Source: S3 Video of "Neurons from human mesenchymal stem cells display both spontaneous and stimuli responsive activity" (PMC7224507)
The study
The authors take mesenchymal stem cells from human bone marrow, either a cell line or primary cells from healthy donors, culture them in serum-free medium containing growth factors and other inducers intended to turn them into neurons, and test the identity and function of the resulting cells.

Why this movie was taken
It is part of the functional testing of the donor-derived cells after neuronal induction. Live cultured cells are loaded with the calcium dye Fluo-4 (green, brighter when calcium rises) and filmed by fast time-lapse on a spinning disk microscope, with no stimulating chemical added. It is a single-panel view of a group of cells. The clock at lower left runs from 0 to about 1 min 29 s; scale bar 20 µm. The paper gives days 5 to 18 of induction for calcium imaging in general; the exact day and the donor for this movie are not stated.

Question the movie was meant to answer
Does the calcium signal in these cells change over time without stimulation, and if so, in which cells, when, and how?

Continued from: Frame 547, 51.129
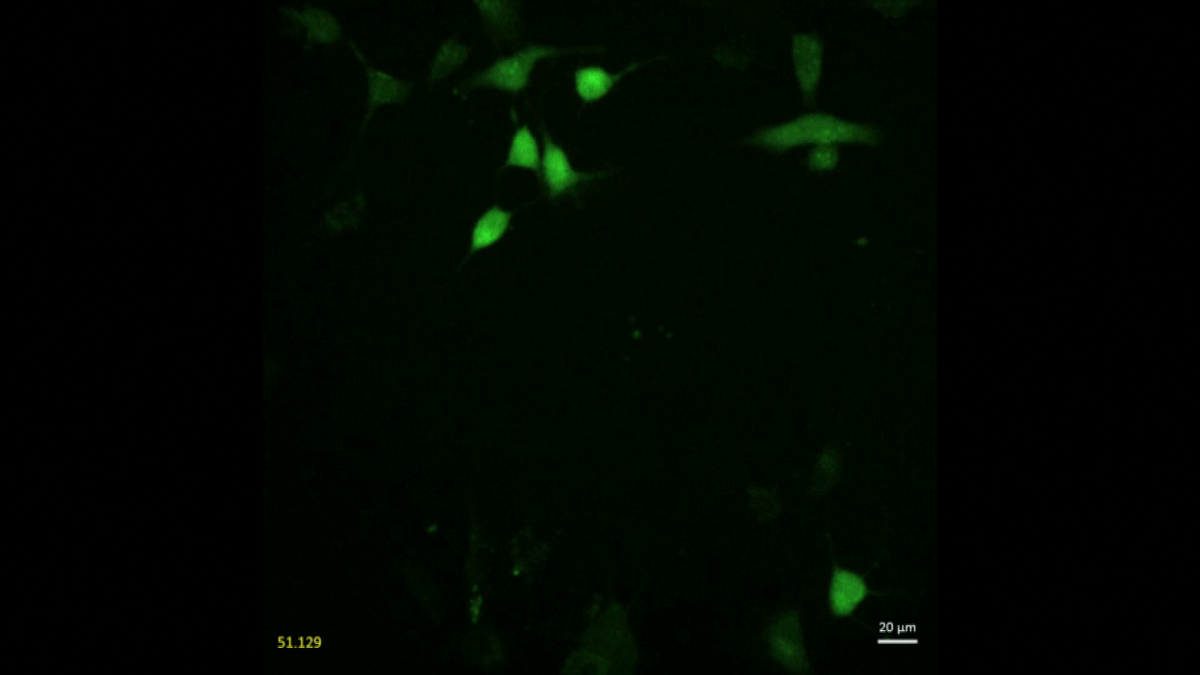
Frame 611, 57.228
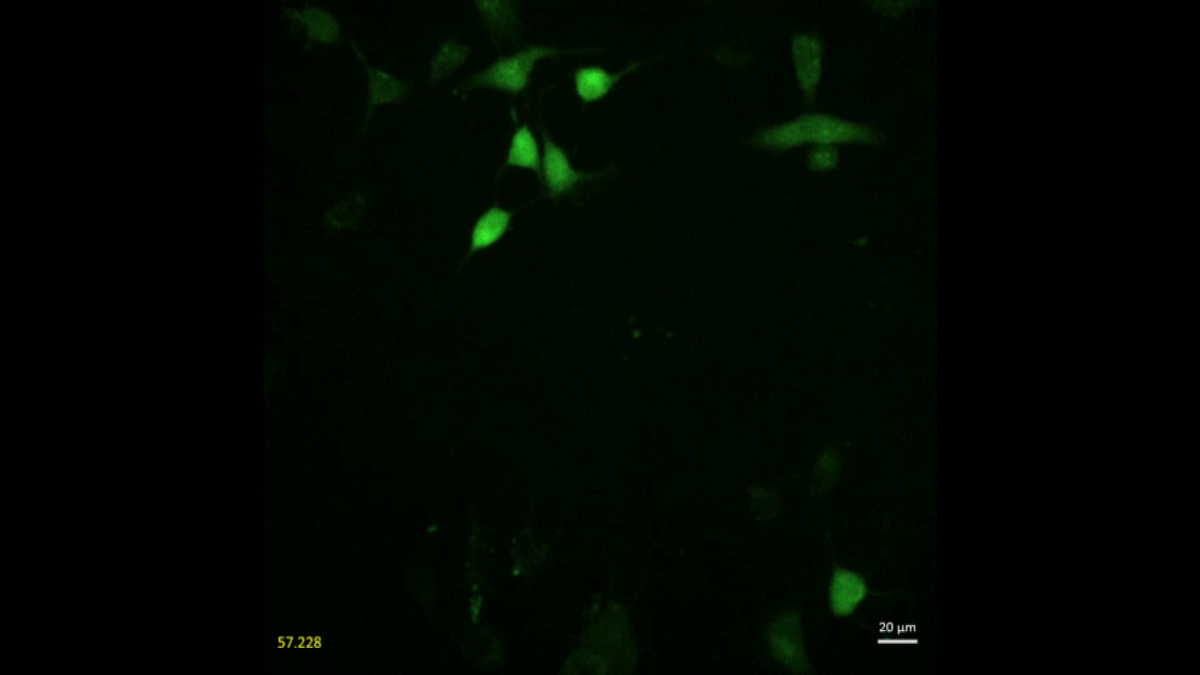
Clearance dominates in most active cells, while the large branched cell completes its calcium rise and the first responder turns upward again. The branched cell's Fluo-4 signal levels off by about 54 s, a little over a quarter above rest, and stays there. The first responder reaches its lowest level near 52 s and then creeps up by 57 s, too gently to call a second transient; its trailing process does not change clearly.

The strand-linked neighbour declines most, its signal falling in the body and the process pointing away from the first responder. Its descent takes many seconds, which suits pumps gradually overtaking residual release or entry better than a single brief spike. The spindle and the small cell beside it return to about their resting levels, and the triangular cell steps down.

The second responder holds its second rise, peaking near 55 s with little decay. That sustained phase again suggests continuing supply, from stores or repeated firing. The third responder eases slowly, its fine processes fainter than before. Cells rising, holding and recovering side by side show no shared timing.

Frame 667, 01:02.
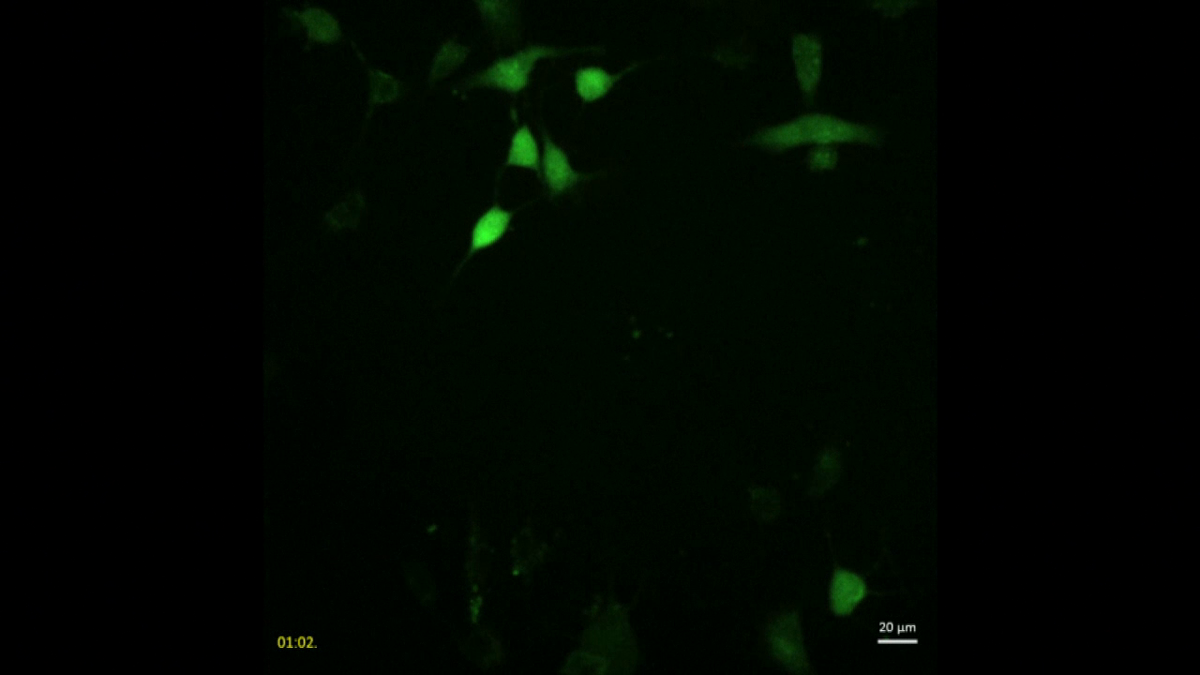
The first responder's second calcium rise becomes clear, making it the second compact cell to repeat. Its body had been creeping up since about 53 s; from about 60 s Fluo-4 climbs faster and is still rising at 1:02. The base of the trailing process brightens with it, and the fine strands toward its neighbours stay visible. Body and process rising together supports a whole-cell event.

This rise starts from a body that had barely fallen below its opening level, some 35–40 s after the first, and it builds over many seconds rather than two or three. That suits renewed store release with entry, though resumed firing could add up the same way.

Other cells act at the same time. The large branched cell takes a second, smaller step up between about 58.5 and 61 s, and the oval cell at the far edge of the upper group starts to brighten from about 59 s. The triangular cell returns to rest and its dark centre reappears. The second responder, which repeated after roughly 26 s, is dimming, so the compact cells do not share a clock. The strand-linked neighbour pauses in its decline, and the other remains nearly steady.

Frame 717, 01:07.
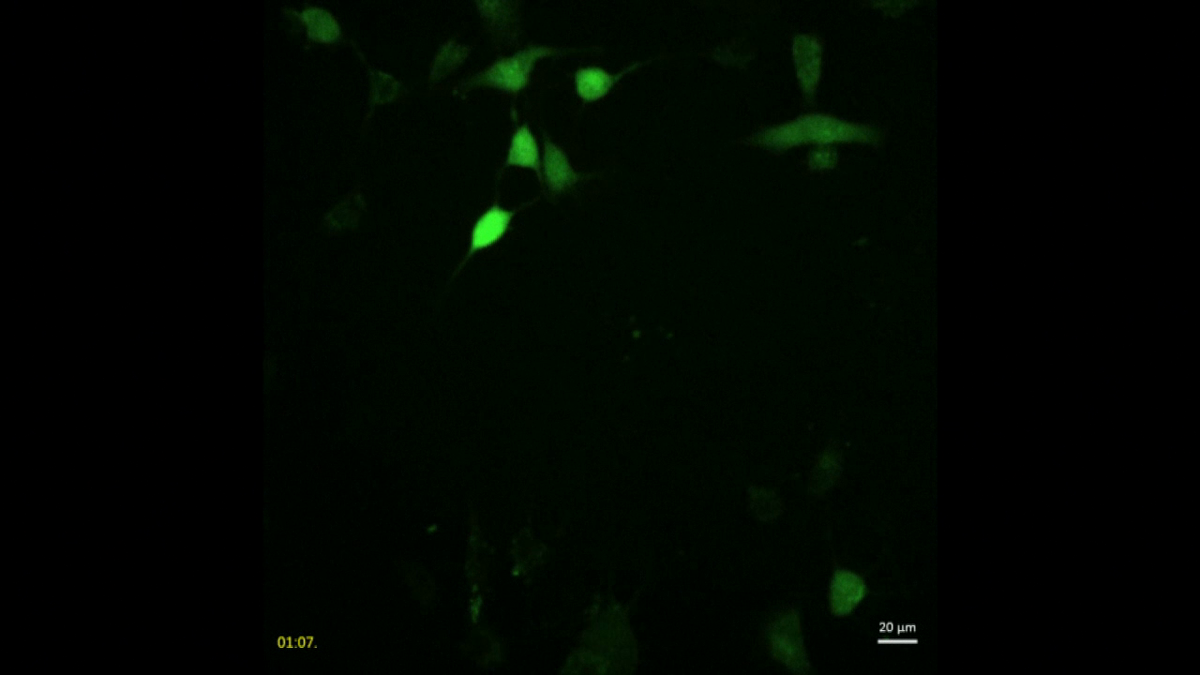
The oval cell at the far edge of the upper group fires a clear calcium transient. Its Fluo-4 signal is halfway up by 1:03, peaks near 1:06 at about twice its resting level, and only starts to ease by 1:07. A rise of a few seconds with no spike at its front again fits store release with entry, or summed firing.

The second responder makes a third, small rise, from about 1:02 to a peak near 1:05.5, and then falls. Its three rises come about 26 s and then 15 s apart, so the cell repeats without a fixed period. That is expected if each release depends on how far stores and IP3 receptors have recovered, but would also fit irregular bursts of firing.

The first responder's second rise is still building: its body climbs through these seconds and saturates progressively. Its trailing process and the strand toward the active neighbour become clearer. That neighbour holds level until about 1:04 and then dims, so this second rise does not drive it upward, although a cell still recovering from its own transient could be refractory. The other linked neighbour begins only a slight rise. The third responder continues clearing calcium.

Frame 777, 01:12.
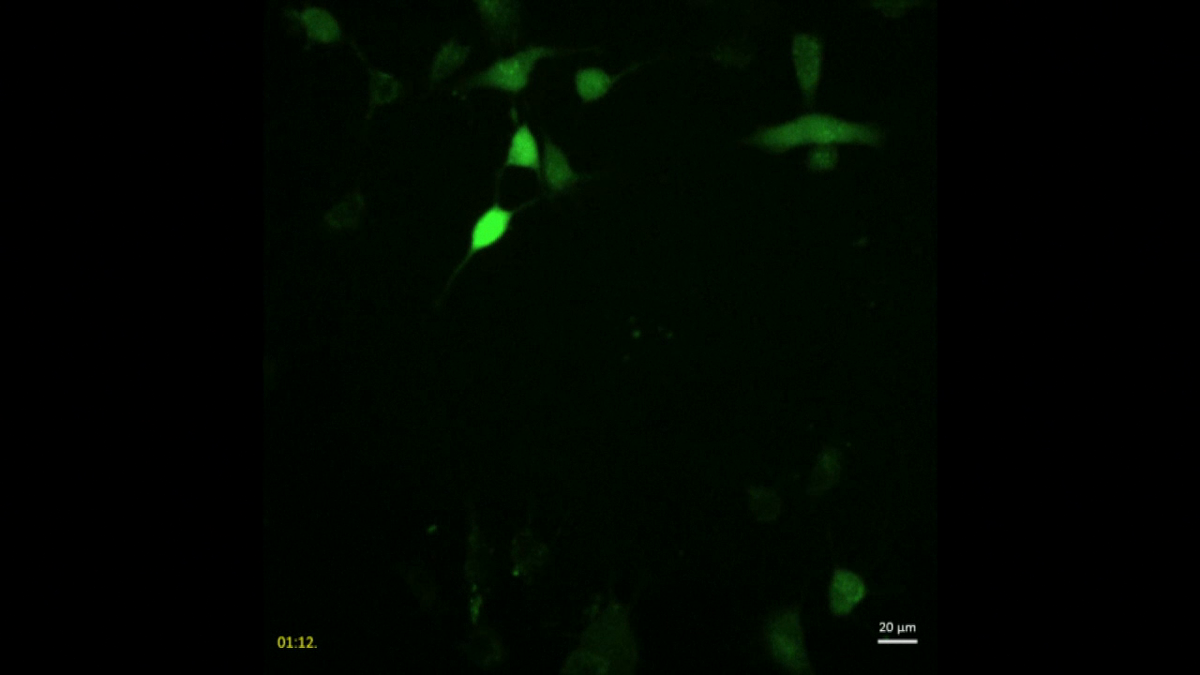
The first responder completes its second calcium rise and its trailing process follows. The body reaches its saturated plateau by about 1:12, while Fluo-4 in the far process strengthens from about 1:02 and peaks at about 1:12, when it can be traced for roughly 30 µm. The process reaches its half-rise about five seconds after the body, unlike the first rise, when both went up together. That suggests slow spread of calcium, local release or continuing entry in the process; a single action potential would light it almost at once. A gradual rise crossing the detection limit could also look like spread.

The second responder falls fast, losing most of its remaining elevation in about five seconds, so clearance dominates after its third rise. The active strand-linked neighbour also drops to near rest, while the other linked neighbour gains about a tenth, a real but weak response. The oval cell at the far edge recovers part of the way, confirming a transient.

At about 1:11 the broad spindle begins a second calcium rise, roughly 36 s after its first, and it is climbing at 1:12 while the small cell pressed against it stays at rest. Contact alone does not carry the signal between them.

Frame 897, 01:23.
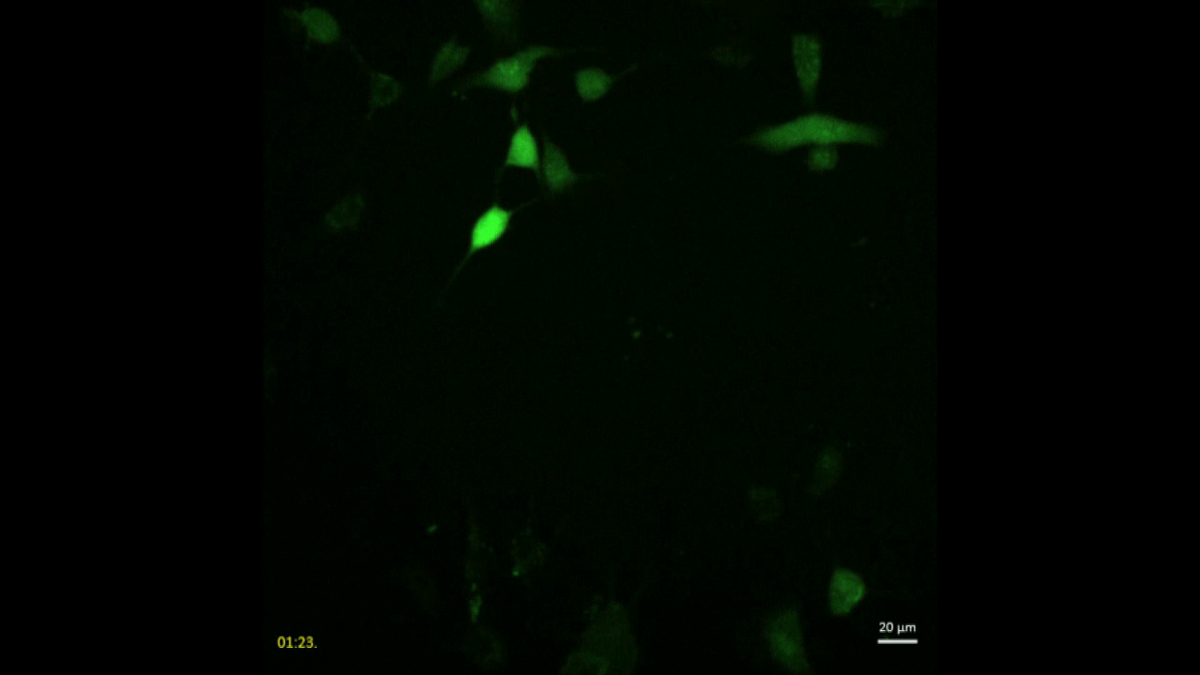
The first responder begins to recover from its second calcium rise, with clearance overtaking supply only late in the interval. Its body stays saturated until about 1:20, then eases by 1:22–1:23, when shading returns at its edges and the far part of its trailing process fades. The saturated phase is slightly longer than the first time, by a few seconds at most, and saturation hides the true peak. Such a long plateau again fits sustained store release with entry, or prolonged firing, rather than one action potential.

The broad spindle peaks at about 1:16, nearly 40% above rest in its centre, and eases; this repeat is about as strong as its first. The other linked neighbour peaks just before it and falls back, so its weak response lasted some fifteen seconds. The active strand-linked neighbour settles near rest and shows no second rise despite some 20 s beside an active cell.

The second and third responders finish clearing their calcium, and the far-edge oval cell continues to recover. From about 1:20 the large branched cell climbs again, and a dim cell out beyond the triangular one starts to brighten, so new rises begin as older ones end.

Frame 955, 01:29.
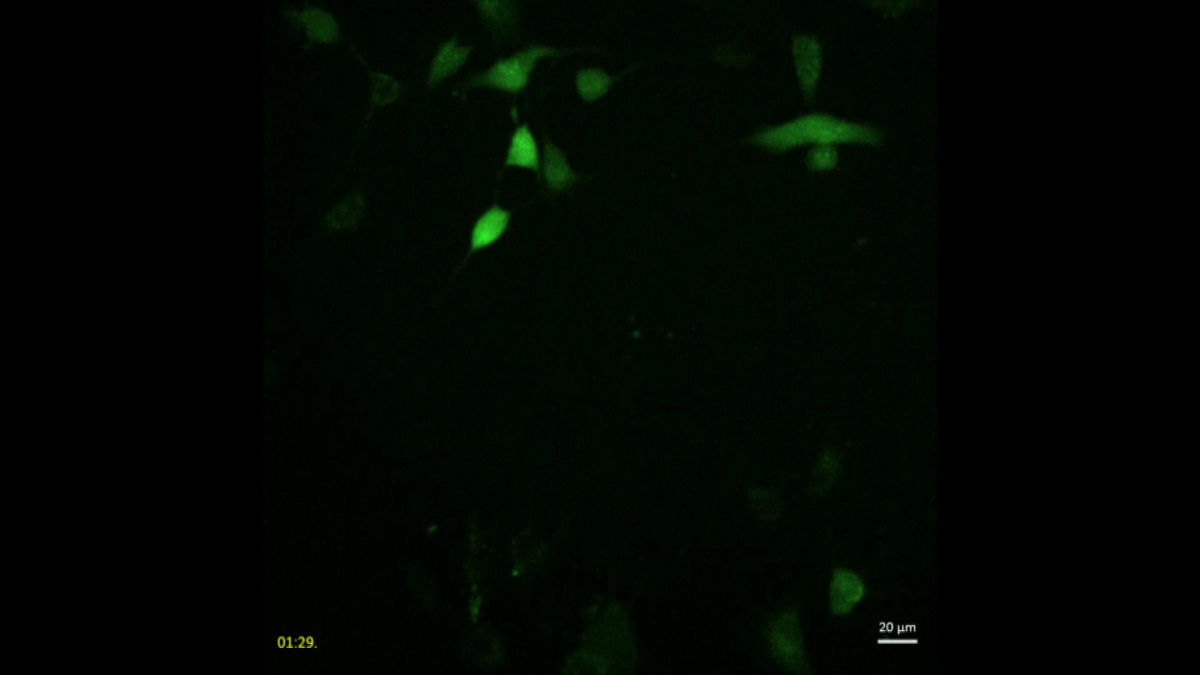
Several cells start new calcium rises just before the recording ends, while the first responder clears its second. A previously silent tapering cell beside the large branched cell fires the quickest rise among the dimmer cells: its Fluo-4 signal creeps up and then jumps within about a second near 1:25, to nearly twice rest, and stays high. The small cell pressed against the spindle repeats at almost the same moment, some 53 s after its first rise. The dim cell beyond the triangular one brightens by about a third, the branched cell keeps climbing, and the spindle's centre turns up again. These lie far apart, so their near coincidence need not mean coupling.

The first responder's signal falls steadily, so shading spreads across the once-saturated body and the far trailing process fades; by 1:29 it is close to its opening level. The second and third responders and the active strand-linked neighbour stay quiet, slightly below their opening levels, probably through gradual dye bleaching.

Without stimulation, then, about half of the visible cells signal, slowly and mostly out of step, and several repeat. Store release with entry probably explains this best, but prolonged firing is not excluded; the movie shows spontaneous calcium activity without proving action potentials or synaptic transmission.

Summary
Donor stromal cells under neuronal induction hold cytosolic calcium low by pumping it out or into the reticulum, and about half of the visible cells let it rise at least once in 89 s without a stimulus. After some 12 s of near silence a broad lower-edge cell rises first (peak 18.5 s). The first compact responder follows in body and process (from 20.5 s), then a second compact cell and a dim oval cell (both half-risen at about 24 s), a third compact cell (28 s), a small cell against the spindle (33 s), the spindle and a triangular cell (about 37–41 s), a neighbour strand-linked to the first responder (45 s), a large branched cell (50 s), a far-edge oval cell (1:03) and a tapering cell (1:25). Repeats come from the second responder (49 and 64 s), the first (about 1:03), the spindle (1:13), the small cell (1:26) and, more weakly, the branched cell.

Most rises take one to several seconds and last tens of seconds. Store release with entry probably explains this best; prolonged firing could look similar.

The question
Yes: Fluo-4 changes over time without added stimulus, and the movie answers this clearly. Twelve cells show clear rises and two show weak ones, while the rest stay flat or fade slowly with bleaching. Frames at 18 s, 30.5 s, 47.4 s, 1:07 and 1:29 show different cells active against the opening frame. Opposite trends in neighbours rule out a general lamp or focus change. The group has no common clock, and the second responder's intervals (about 26 and 15 s) show no fixed period. How calcium rises is only partly answered: the kinetics are slow, but the source, action potentials and synaptic transmission are not shown. The paper's companion recording of uninduced cells shows no comparable rises, but those cells are confluent, dimmer and bleach strongly, so it is a weak control; undifferentiated adipose mesenchymal stem cells elsewhere oscillate spontaneously and asynchronously, for about two minutes per event (PMC5397732).

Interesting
First, neighbours sometimes rise close in time: the dim oval cell leads the third responder, at the end of whose process it lies, by about four seconds, and the branched cell starts within half a second of the second responder's repeat. This could mean coupling through gap junctions or ATP, or coincidence. I favour coincidence, since cells some 200 µm apart also start together and touching cells often do not. Carbenoxolone or apyrase, with many pairs tested against shuffled timing, would help.

Second, activity does not follow shape: the broad spindle and the broad lower-edge cell signal as the compact cells do, though the largest visible rises are in compact cells with thin processes. Staining the same cells afterwards for neuronal markers, with uninduced donor cells as controls, would test whether activity tracks differentiation.

Third, the triangular cell's dark centre, probably the nucleus, goes from about 60% of the rim's brightness to matching it during the rise (45–47 s) and is dark again soon after 1:02. Calcium crosses the nuclear envelope freely in hippocampal neurons (PMC1950097) and may affect transcription here. Confidence is moderate, since out-of-focus cytosol could contribute; a nuclear-targeted calcium sensor would decide.

